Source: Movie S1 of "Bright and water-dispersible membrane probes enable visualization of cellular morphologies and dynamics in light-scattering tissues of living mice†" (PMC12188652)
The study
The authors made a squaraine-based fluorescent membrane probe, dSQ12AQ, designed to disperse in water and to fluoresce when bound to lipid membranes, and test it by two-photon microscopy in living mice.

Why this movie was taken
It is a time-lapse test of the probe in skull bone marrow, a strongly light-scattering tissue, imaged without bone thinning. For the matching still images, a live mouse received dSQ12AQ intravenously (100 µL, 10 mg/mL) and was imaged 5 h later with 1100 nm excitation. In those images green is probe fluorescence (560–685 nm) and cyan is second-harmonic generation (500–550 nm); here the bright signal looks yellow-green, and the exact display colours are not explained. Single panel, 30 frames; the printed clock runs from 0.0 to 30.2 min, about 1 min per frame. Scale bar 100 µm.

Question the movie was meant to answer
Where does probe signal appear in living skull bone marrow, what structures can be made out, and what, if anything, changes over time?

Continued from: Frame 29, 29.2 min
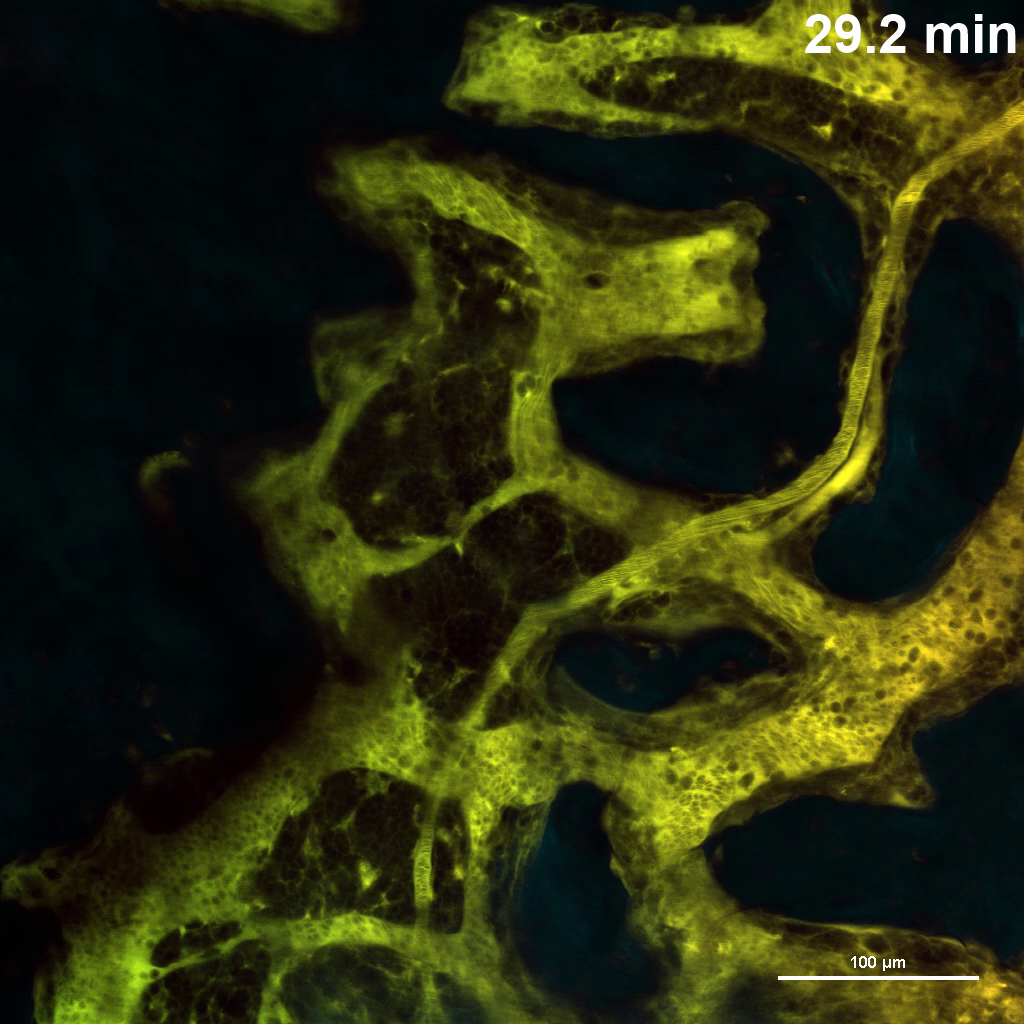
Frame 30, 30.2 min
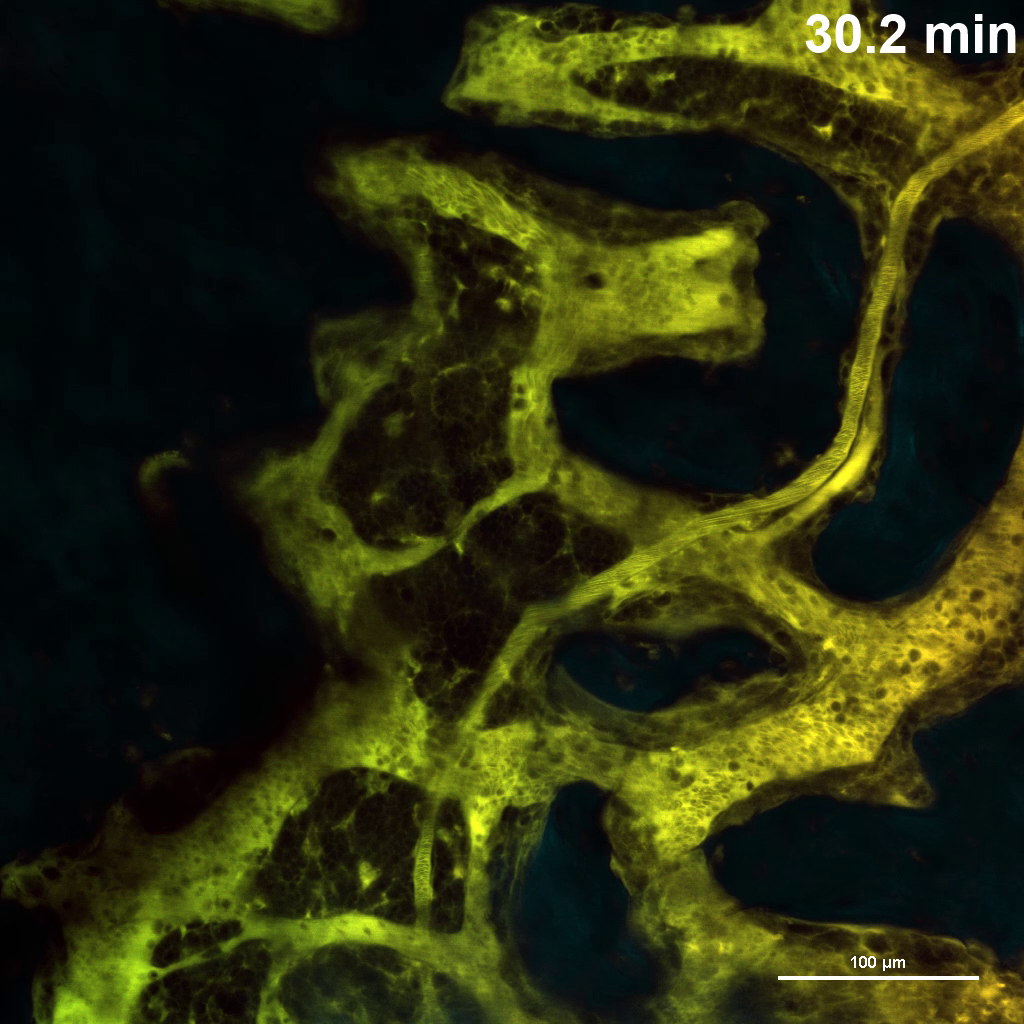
Blood slows in some segments while it clears or speeds up in others, so local, unsynchronised flow persists to the end. In the narrow neck, several separate dark, rounded profiles, probably leukocytes, lie in the upper corner and against the opposite wall, with streaks between them. In the uppermost part of the blunt-ended sinusoid, elongated cell outlines also sharpen. By contrast, the transverse channel below the lower marrow island loses its crowded mosaic and shows smoother contents with a few dark cells, and the slim side branch turns bright and smooth again, extending its alternation.

The dark oval in the blunt-ended sinusoid has been present for the whole half hour, and whether it is an arrested cell or a fixed structure remains unresolved. In the broad sinusoid, several round dark cells that arrived at different times are still in place, which supports gradual leukocyte arrest there.

Over half an hour, then, the probe outlines sinusoids, a probable arteriole and moving blood cells, with weaker honeycomb labelling and a few probe-rich resident cells outside. The vessel architecture holds and no net leakage is visible, but labelling is not constant. The central islands end with about half their initial signal and the broad sinusoid with about nine-tenths, so stationary tissue probably bleaches or loses probe while the blood is replenished.

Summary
Skull marrow pairs fast-flowing feeding vessels with wide, slow sinusoids that collect blood cells around islands of blood-forming tissue. Here dSQ12AQ labels the blood compartment strongly from 0.0 min. A narrow, probable arteriole, 10 to 13 µm wide in its straight stretch, keeps its regular stripes to 30.2 min, consistent with fast red cells smeared by the scan. In the sinusoids, streaks and individual cell outlines alternate segment by segment, so flow or cell packing varies locally and out of step.

Three slower changes run beneath this. Round, leukocyte-like cells become more numerous in the broad sinusoid and, from 10.4 min, in the narrow neck, and several stay in place for many minutes. The blind end of the blunt-ended sinusoid progressively empties of blood cells and brightens by over a third until 25.0 min, then partly refills. The honeycomb islands and some branched cells steadily dim: the central islands end at about half their initial signal, the uppermost at about five-sixths, while the broad sinusoid keeps about nine-tenths. The vessel layout holds, with no probe gain in the islands.

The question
The movie answers this partly. Signal is strongest in the sinusoids and the probable arteriole, and weaker in the honeycomb outlines of the islands and in scattered bright cells. The bone matrix is nearly unlabelled (all frames). Vessel layout, blood-cell outlines and packed marrow cells can be made out; 8.3, 16.7 and 30.2 min show blood cells best. Blood contents change by the minute, while the broad distribution of probe does not, apart from fading of the stationary tissue. The movie cannot show how the probe reached the islands, because it was already there at 0.0 min. Cell-free lumen is among the brightest, so plasma carries much of the vascular signal; what the probe binds there is not shown. Fading could be bleaching or probe loss. The bone's second-harmonic signal stays steady, which argues against falling laser power, but slow sideways drift of about 5 µm and a possible small focus shift limit local comparisons. Cell identities are inferred from shape.

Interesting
1. Leukocyte-like cells accumulate in sinusoids. Distinct dark profiles in the broad sinusoid rise from about 4 or 5 in the first five minutes to mostly 10 to 17 from 20 min. One holds its place from about 4 min to the end, another from about 13.6 min, another from 26.1 min. A companion movie of the same field at another depth, with the same clock, shows the narrow neck filling with such cells, so a focal shift alone is an unlikely cause. The response could be to imaging, anaesthesia or the probe. Confidence is high for the increase and low for the cause. Test with labelled neutrophils, lower laser exposure and a no-probe control.

2. The blunt-ended sinusoid separates plasma from cells: its blind end turns smooth and bright by 21.9 to 25.0 min. Cells probably bypass a near-stagnant pocket, perhaps aided by slower flow through its increasingly cell-filled neck. Confidence is high for the clearing and low for the mechanism. Test by tracking labelled red cells with fast line scans.

3. A probe-rich cell in the lower island goes from compact and rounded at 0.0 min to irregular or branched by 25.0 min. It could be a macrophage extending processes. Confidence is moderate for the shape change, since focus may have shifted, and low for identity. Test with a macrophage reporter and fast z-stacks.

4. A dark oval in the blunt-ended sinusoid keeps its place from 0.0 to 30.2 min while blood around it changes, and a similar dark spot appears there in the companion plane. This leans toward a tissue pillar or fold over an arrested cell. Confidence is high for persistence and low for nature. Test with leukocyte and endothelial labels in three dimensions.

